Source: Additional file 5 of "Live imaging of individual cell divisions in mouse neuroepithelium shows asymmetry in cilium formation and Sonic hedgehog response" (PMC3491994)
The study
The authors set up ex vivo live imaging of slices of mouse embryonic day 8.5 neural tube, to follow single cell divisions in the neuroepithelium together with fluorescent reporters of primary cilia or of the response to Sonic hedgehog.

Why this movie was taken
It follows one labelled cell and its progeny with a cilium marker. Low-dose tamoxifen at E6.5 switched on dsRed (red) in scattered cells by Cre recombination; red marks a cell and all its descendants. The embryo was cultured about 18 h with lentivirus carrying SsTR3-GFP (green), a marker of the ciliary membrane, then sliced. The virus was applied to the whole embryo, so green need not be confined to red cells. Single panel; confocal z-stacks (60x objective, up to 8 µm deep, 0.4 µm steps) every 10 min at 37°C. The printed clock appears to run from about 50 min to 2 h 20 min; frames are repeated in the file. Printed scale bar 5 µm. The white arrow was added by the authors.

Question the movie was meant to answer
How does the ciliary marker behave in a labelled neuroepithelial cell and its daughters around division?

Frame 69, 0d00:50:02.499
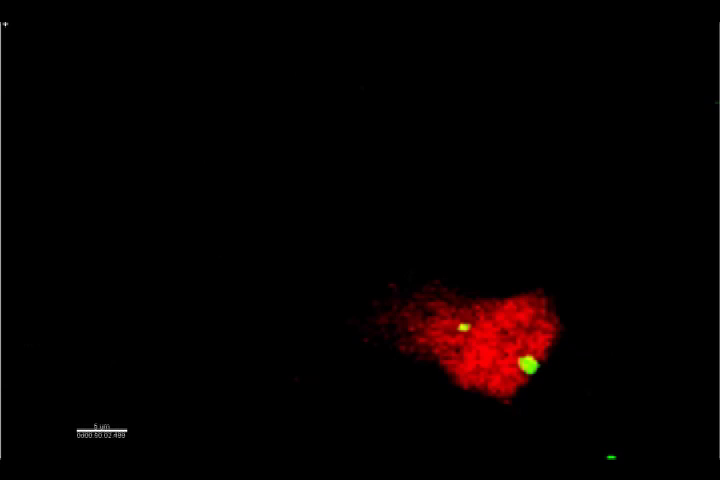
The system is the neuroepithelium of the early mouse neural tube, a single sheet of elongated progenitors spanning from the lumen (apical) to the basal surface. Each interphase progenitor normally projects one primary cilium from its apical membrane into the lumen, built on the mother centriole and needed to transduce Sonic hedgehog. Because centrioles also serve the spindle poles, progenitors resorb the cilium before mitosis (PMC8566538), which occurs apically, and daughters then rebuild their own. SsTR3-GFP, a receptor that concentrates in ciliary membrane, should show whether that membrane disappears, persists or is shared unequally; dsRed shows which cells belong to the lineage.

During the first 50 min (the clock starts at 0:00) the dsRed soma roughly doubled in visible area as it came further into the imaged depth. It carried one SsTR3-GFP focus over its body until 0:20, none detectable at 0:30, and one at its edge from 0:40. The cell did not divide meanwhile, so a focus can vanish for one stack through depth or tilt alone, although rapid loss and recovery is possible.

At 0:50 the dsRed domain, roughly 19 µm long, has a broad, bright body about 10 µm across and a fainter taper, consistent with a progenitor's soma and a process leaving the stack. No boundary resolves it into two cells. The SsTR3-GFP focus at the edge, about 2 µm, is probably a cilium there. A smaller one about 7 µm away over the cell could be a vesicle, a ciliary remnant, a second cell's cilium, or a neighbour's overlapping in projection. A third focus lies outside the lineage, as expected from whole-embryo infection.

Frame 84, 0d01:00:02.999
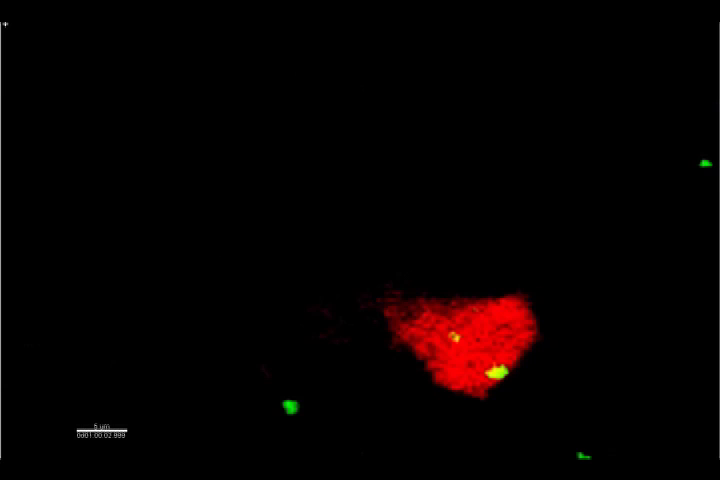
The labelled cell's dsRed taper has mostly faded, trimming the visible domain from about 19 to 17 µm, but the bright body keeps its length of about 14 µm and is slightly brighter. A progenitor gathering its cytoplasm into the soma before mitosis could begin like this. A change in imaged depth is at least as likely, because the soma itself has hardly changed and new SsTR3-GFP foci have come into view outside the lineage. There is still no cleavage furrow or boundary between daughters.

The large SsTR3-GFP focus stays at the cell's edge as the cell shifts by about 2 µm, and it travels about 3 µm, as does an outside focus. That common drift says only that the tissue moves, but the focus keeps its place on the cell, so it is probably attached and its ciliary membrane has not been lost. It is now more elongated, which may be only a change in orientation. The smaller focus is dimmer and lies about 5.5 µm from the large one, down from about 7 µm. Its membrane may be moving or being dismantled, but one interval cannot separate that from a shift in depth.

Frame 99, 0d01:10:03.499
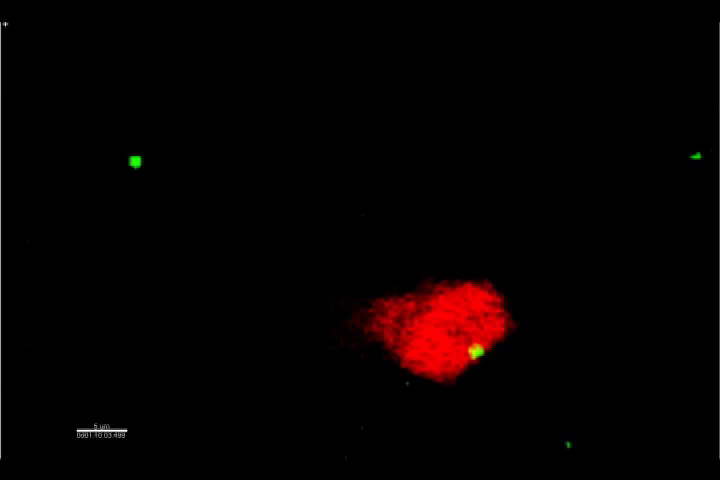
The labelled cell now keeps a single visible pool of SsTR3-GFP: the smaller focus over its body is gone, while the large focus persists at the same edge. If the smaller focus was this cell's vesicle or ciliary remnant, its membrane may have been resorbed, trafficked away or merged with the large focus. However, the large focus has not grown; it is dimmer and more compact, about 1.6 µm across against 2.2 µm long before, through shortening or reorientation. A bright focus outside the lineage has also vanished and another has appeared, so loss from the imaged depth explains the disappearance equally well.

The cell is not gathering itself in for mitosis. Its dsRed domain remains about 17 µm long including a faint taper, and no furrow has formed, which further weakens premitotic rounding. The large focus travels about 3 µm with the cell, farther than the outside foci that can be followed (about 1–2 µm), strengthening the case that this ciliary membrane belongs to it.

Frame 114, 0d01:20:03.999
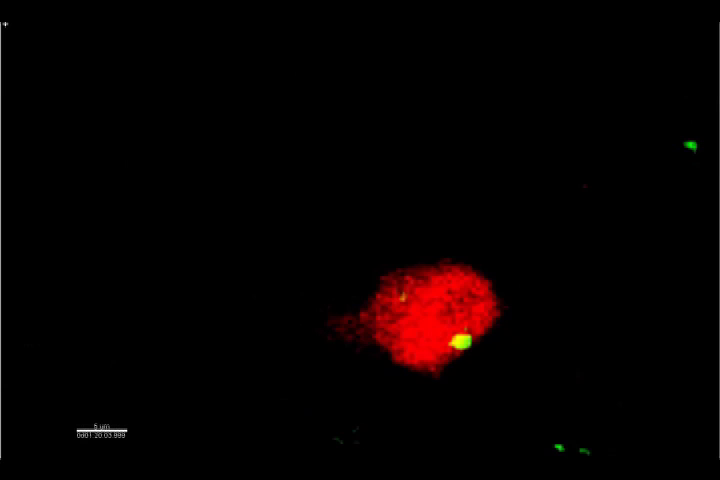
The labelled cell is now rounder: the shoulder between soma and process has filled in, leaving a compact dsRed body about 13 by 11 µm and a thin, faint process. This partly revives premitotic rounding, in which cortical tension gathers cytoplasm into the soma while a fine basal process can remain. There is still no furrow or second body, and an interphase soma changing its tilt or depth could look similar.

SsTR3-GFP at the cell's edge is brighter and again about 2 µm long, so the shortening last interval was not progressive disassembly, and ciliary membrane persists even if the cell is approaching mitosis. Its fluctuation probably reflects orientation or depth, although delivery of more receptor is possible. A faint focus has appeared over the opposite side of the body, about 7 µm away. If it is the earlier small focus, that membrane was never resorbed or merged; it could equally be a new vesicle, a nascent cilium or a neighbour's signal.

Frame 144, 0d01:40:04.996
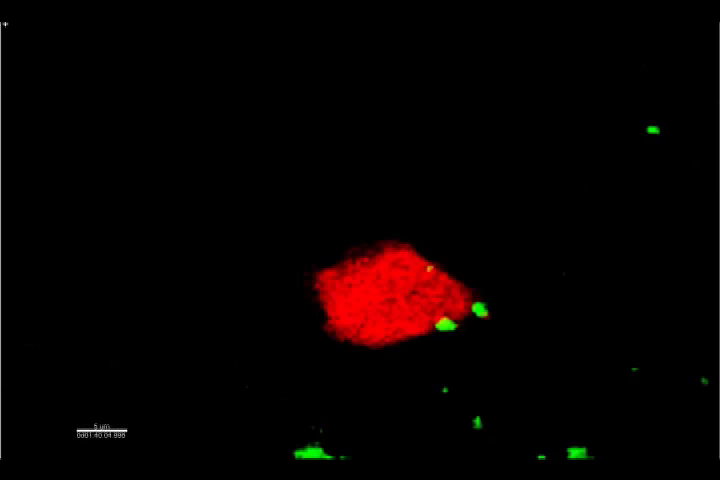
The labelled cell now has a second bright SsTR3-GFP focus at its edge. It appears only in the last ten minutes, about 3.5 µm from the first and just beyond a newly tapered end of the dsRed body. The first focus shows no obvious shrinkage or splitting, so the newcomer is not clearly a fragment of it. It could be a cilium newly marked or rebuilt by a daughter, but no furrow or second body is resolved. Several bright foci also appear outside the lineage, so a depth shift exposing an existing cilium, possibly a neighbour's, explains it equally well. A speck of dsRed beside it hints at a lineage connection.

Before this, the fine process dropped from view and the original focus slid about 2 µm along the cell edge toward the end that now tapers. Its ciliary membrane therefore persists but shifts relative to the soma. The angular, roughly 15 µm outline weakens premitotic rounding again. The faint small focus vanished and one reappeared elsewhere, so it is probably not one stable structure.

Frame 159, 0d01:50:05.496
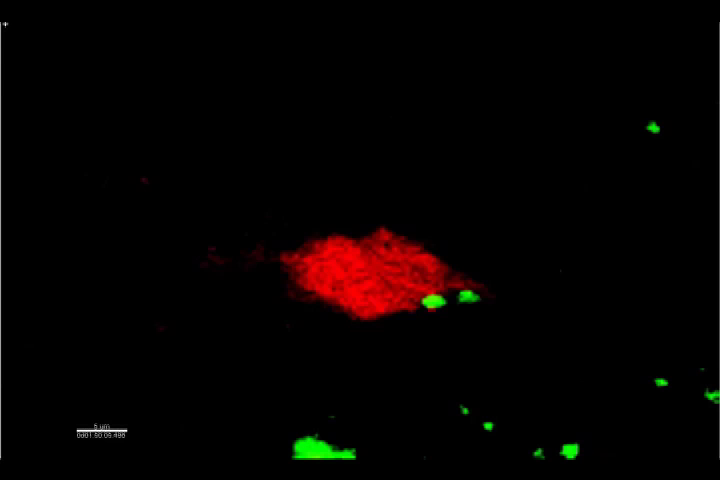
The labelled domain is re-extending rather than rounding for mitosis: dsRed now spans about 20 µm, with a thin taper passing beside the second SsTR3-GFP focus and faint process-like fragments at the opposite end. This resembles the elongated form of an interphase progenitor, or of daughters regaining it, although tilt or depth could contribute; total dsRed signal has fallen by about a fifth, so some cytoplasm has probably left the stack. A notch now separates two lobes along one side, one brighter than the other. That could be an incipient boundary or two overlapping daughters, but the opposite side has no matching indentation and the body remains continuous, so division is unproven.

Both large SsTR3-GFP foci persist, still about 3.5 µm apart. The body shifts by about 3 µm, the first focus by about 2.7 µm and the second by about 1.8 µm, while a distant outside focus barely moves. The first therefore still travels with the cell. The second follows it less closely, but dsRed now runs beside it, which makes a link to this lineage more likely. Two ciliary membranes near one tapered, possibly apical, end would fit neighbouring daughters, but an adjoining cell's cilium could travel with them. The second is slightly dimmer, so it shows no growth.

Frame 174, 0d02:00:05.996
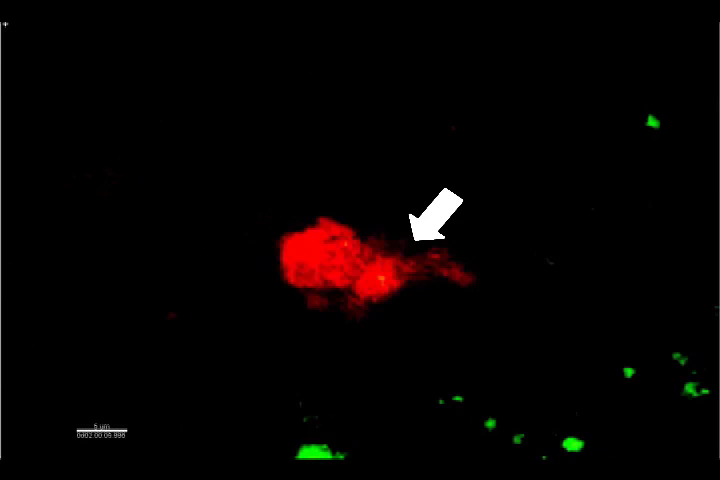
The labelled lineage no longer shows either large SsTR3-GFP focus at its edge, and its dsRed domain now resolves into two unequal bright lobes. Ciliary membrane could have been resorbed or shed around a division, as centrioles are freed for the spindle. The order fits poorly, though: progenitors resorb cilia before mitosis (PMC8566538), and here both foci persisted until the last stack before the lobes appeared. The cell was also elongated then, whereas another dsRed progenitor filmed in this study rounds up just before splitting.

Loss from the imaged depth is at least as likely. This lineage's focus also vanished for one stack at 0:30 without division, and its total dsRed signal has fallen by about a third since 1:40, so part of it has probably left the stack. Many outside foci remain, which argues against bleaching and a whole-field loss but not against local tilt.

The larger lobe, about 8 by 7 µm, is rounder and brighter. The smaller, about 4 µm across, lies toward the former foci and leads into a faint process about 6 µm long; faint dsRed patches lie beneath both. They could be separating daughters, one only partly captured, or one soma with a swollen process; no clear gap separates them. A tiny SsTR3-GFP speck over the smaller lobe, with a fainter one over the larger, may be internalised ciliary membrane. The first carries only a few per cent of a large focus's signal.

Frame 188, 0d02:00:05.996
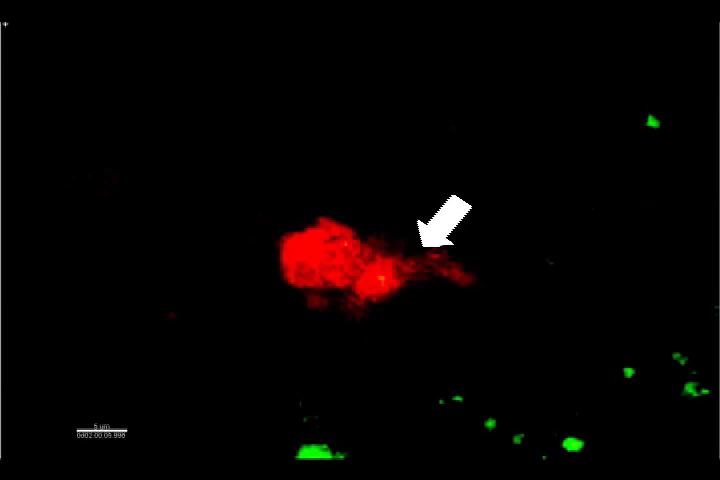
The labelled lineage shows no new behaviour here, because this is the same time point displayed again: the clock, both dsRed lobes, the faint process and the SsTR3-GFP foci outside the lineage are all unchanged. Only the authors' arrow has moved, so its shift says nothing about movement of the cell or of its ciliary membrane.

The missing edge foci and the tiny SsTR3-GFP specks over the two lobes therefore still rest on a single stack. Their reappearance here does not confirm that the cilia were lost or that their membrane was internalised. The next stack could help: two separate dsRed bodies would support division, and large foci returning at the old positions would favour a temporary loss from the imaged depth, although rapid regrowth by daughters could look similar.

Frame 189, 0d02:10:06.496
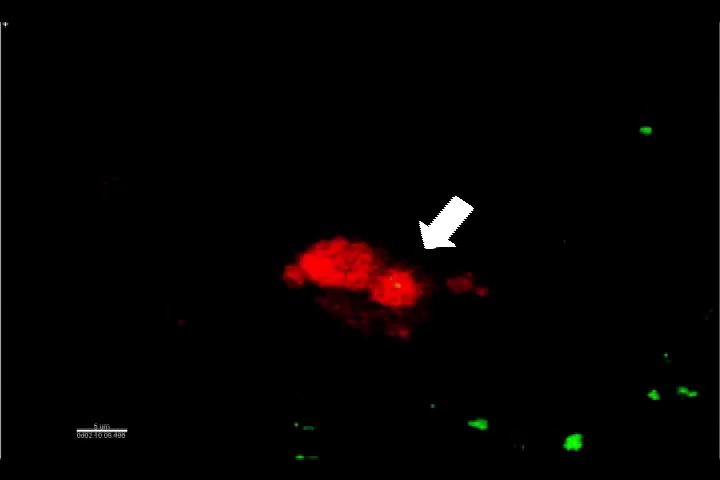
The labelled lineage now looks more like two adjoining cell bodies. The dsRed lobes are pinched from both sides, the neck between them narrowing from about 4.5 to 3 µm; the smaller has become rounder, about 5 by 4 µm, while the larger has flattened. Cytokinesis would produce this deepening constriction, but the lobes still touch, so separation remains unproven. Much of the lineage has also left view: total dsRed signal fell by more than a third in ten minutes, too much for division alone, so a shrinking section through one folded cell could look the same.

The process has broken into fragments beyond a gap of about 3 µm, a small bud protrudes from the larger lobe, and a dim dsRed sheet extends beneath both lobes, ending in a brighter spot. Thin or deeper parts lying partly outside the stack could explain these, but so could blebbing of a stressed or dying cell.

Neither large SsTR3-GFP focus has returned, so their absence has lasted two stacks. With so much of the lineage out of view, that does not show they were dismantled. The tiny speck over the smaller lobe moved about 2 µm with it, making a real associated structure more likely than noise: probably retained ciliary membrane, a vesicle or a very small cilium. The speck over the larger lobe is gone, so unequal inheritance is possible but unproven.

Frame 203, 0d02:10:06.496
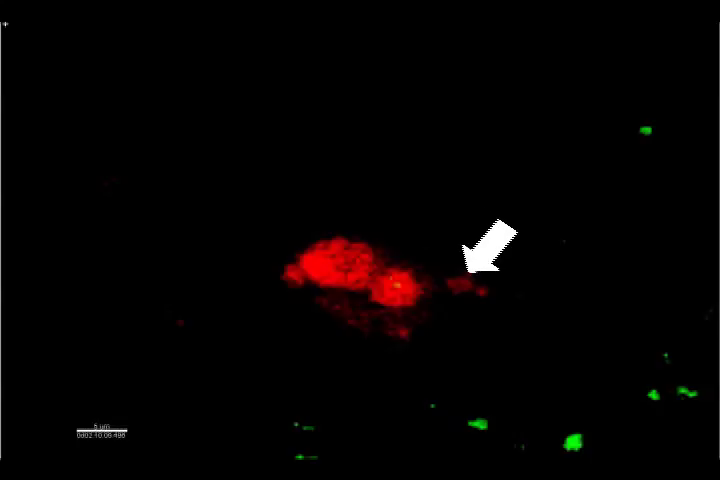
The labelled lineage has not changed, because this is the same stack held on screen: the clock, both dsRed lobes, the detached fragments and every SsTR3-GFP focus match. Only the authors' arrow has moved, from beside the smaller lobe to the dsRed fragments beyond it. No SsTR3-GFP is detectable on those fragments, so they show no ciliary membrane at this moment. They are probably parts of the thin process connected outside the imaged depth, although shed cytoplasm remains possible.

If the dim dsRed sheet beneath the lobes is thin or deeper cytoplasm of the same lineage, the bright lobes are not its full extent. The pinch could then be folding within one cell rather than cytokinesis, so two daughters remain a guess. The speck over the smaller lobe gains no support from this repeat.

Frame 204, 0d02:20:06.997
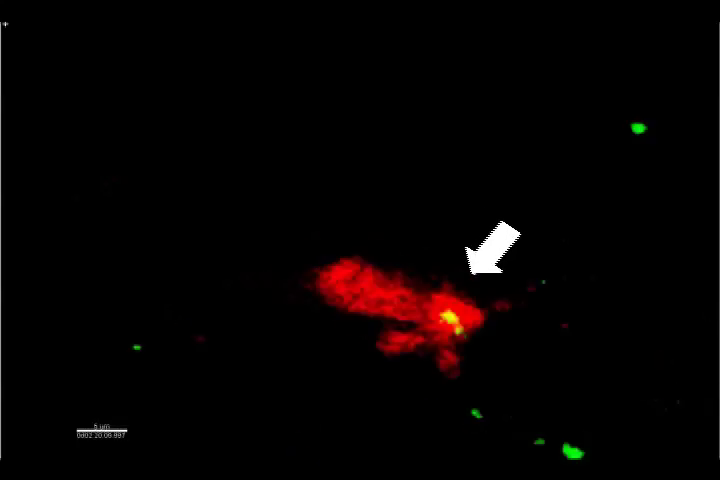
The labelled lineage now carries strong SsTR3-GFP again, on one lobe only. The tiny speck over the smaller lobe has given way to a bright focus with a thin tail, about 3 µm long overall, while the larger lobe shows none. If the lobes are daughters, one may be rebuilding its cilium first; a ciliary membrane remnant kept at the older mother centriole speeds regrowth in neural progenitors (PMC8566538). However, the signal rose about 30-fold in ten minutes to the level of the foci last seen at 1:50. Total dsRed signal also recovered by nearly half in the same interval, and the smaller lobe enlarged from about 15 to 26 µm². An existing cilium returning to the imaged depth with its cell explains that step at least as well as growth. The focus lies about 6 µm from the former speck while the outside foci that can be followed moved about 1 µm, so it follows the lobe's motion, but it need not be the same structure.

The lobe centres have separated from about 6 to 8 µm, yet the dsRed bridge between them, about 2.5 µm wide, has not clearly thinned as completing cytokinesis should make it. Division remains unproven. The sheet beneath now shows two brighter protrusions: probably processes of the lineage, though blebs are possible.

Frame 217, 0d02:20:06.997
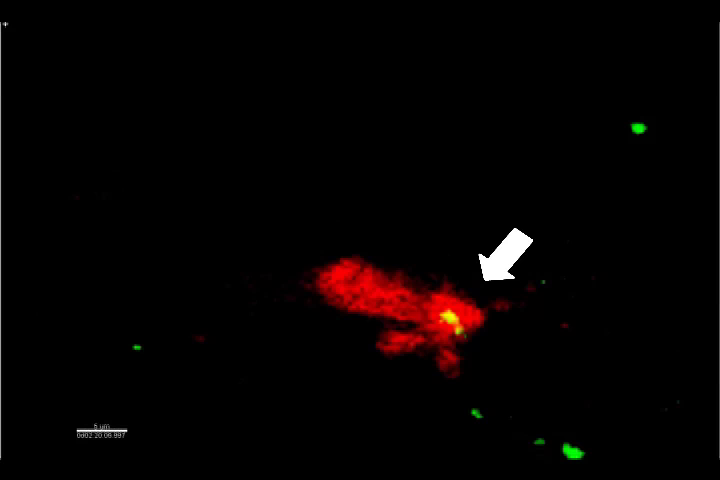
The labelled lineage has not changed, because this is the same stack held on screen: the clock, the dsRed bodies and their bridge, both protrusions beneath, and every SsTR3-GFP focus match. Only the authors' arrow has shifted slightly. The one-sided return of ciliary membrane therefore still rests on a single time point, and the hold cannot show whether the focus is growing or stable.

The SsTR3-GFP focus lies over the smaller lobe in projection, with its tail pointing toward the lobe's margin. The large foci from 0:40 to 1:50 sat at the cell's edge, but before 0:30 this lineage's focus also lay over the body, so the position is not special to a new cilium. It could be a cilium lying above or below the soma, or an internal membrane pool being delivered to a new cilium, so rebuilding remains a guess. SsTR3-GFP marks membrane only; without a centriole or axoneme marker and a clear gap between the lobes, neither regrowth nor unequal inheritance by two daughters is established.

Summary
Neural progenitors normally carry one apical primary cilium, which they need to sense Sonic hedgehog. They usually dismantle it as centrioles go to the spindle, and daughters rebuild their own. Here dsRed marks one lineage and SsTR3-GFP reports ciliary membrane.

From 0:00 to 0:20 the labelled cell carried one SsTR3-GFP focus; none was detectable at 0:30, and one was back at its edge at 0:40, without division. A large focus then stayed at the edge until 1:50, probably its cilium. The cell changed from tapered to compact (about 13 by 11 µm at 1:20), then elongated again, with no furrow. A second large focus appeared about 3.5 µm from the first at 1:40 and remained at 1:50. By 2:00 both were gone and dsRed formed two unequal, touching lobes, with a tiny speck over the smaller. At 2:10 the pinch was deeper and the speck had moved with its lobe, but total dsRed signal had fallen by more than half since 1:40. By 2:20 part of that signal had returned, the lobe centres were about 8 µm apart, still bridged, and the smaller carried a bright focus about 3 µm long, while the larger had none.

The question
The movie answers this only in part. Large SsTR3-GFP foci are present at 1:50, missing at 2:00 and 2:10 when two lobes are visible, and one is back at 2:20 on the smaller lobe only, after an absence of 10–30 minutes. That would fit ciliary membrane being lost around division and returning first in one daughter.

The sequence of foci is visible, but its meaning is not settled. The same lineage lost and regained a focus around 0:30 without dividing. The late return, about 30-fold in ten minutes, coincides with dsRed coming back into the stack. Loss from the imaged depth is therefore at least as good an explanation as disassembly and regrowth. No spindle, chromosomes, rounded mitotic cell or clear gap shows division, so "daughters" is an inference; another dsRed progenitor in this study rounds up and then forms two compact bodies of similar size. The movie ends before the larger lobe's fate is known.

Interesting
1. A tiny SsTR3-GFP speck preceded the bright focus in the same lobe (2:00–2:20). Retained ciliary membrane may seed the new cilium, as reported in neural progenitors (PMC8566538), but the jump to full brightness also fits an old cilium returning to view. Confidence is low. Test by photoconverting tagged ciliary membrane before mitosis, with centriole and axoneme markers, imaging every 1–2 minutes.

2. A second large focus appeared at 1:40, before two lobes were visible. It could be a neighbour's cilium, ciliary membrane separated from the first, or a sign that two cells already overlapped. Confidence in any one is low. Test with membrane and nuclear markers in full three-dimensional stacks.

3. Total dsRed signal rose more than threefold from 0:00 to 1:40, fell by more than half by 2:10, then recovered by nearly half at 2:20. Such a reversible change is best explained by the lineage moving into and out of the stack, although shrinkage and blebbing of a stressed cell could add to the fall. I am sure of the change and fairly confident of depth as the main cause. Test with deeper stacks, a chromatin marker and a live caspase reporter.

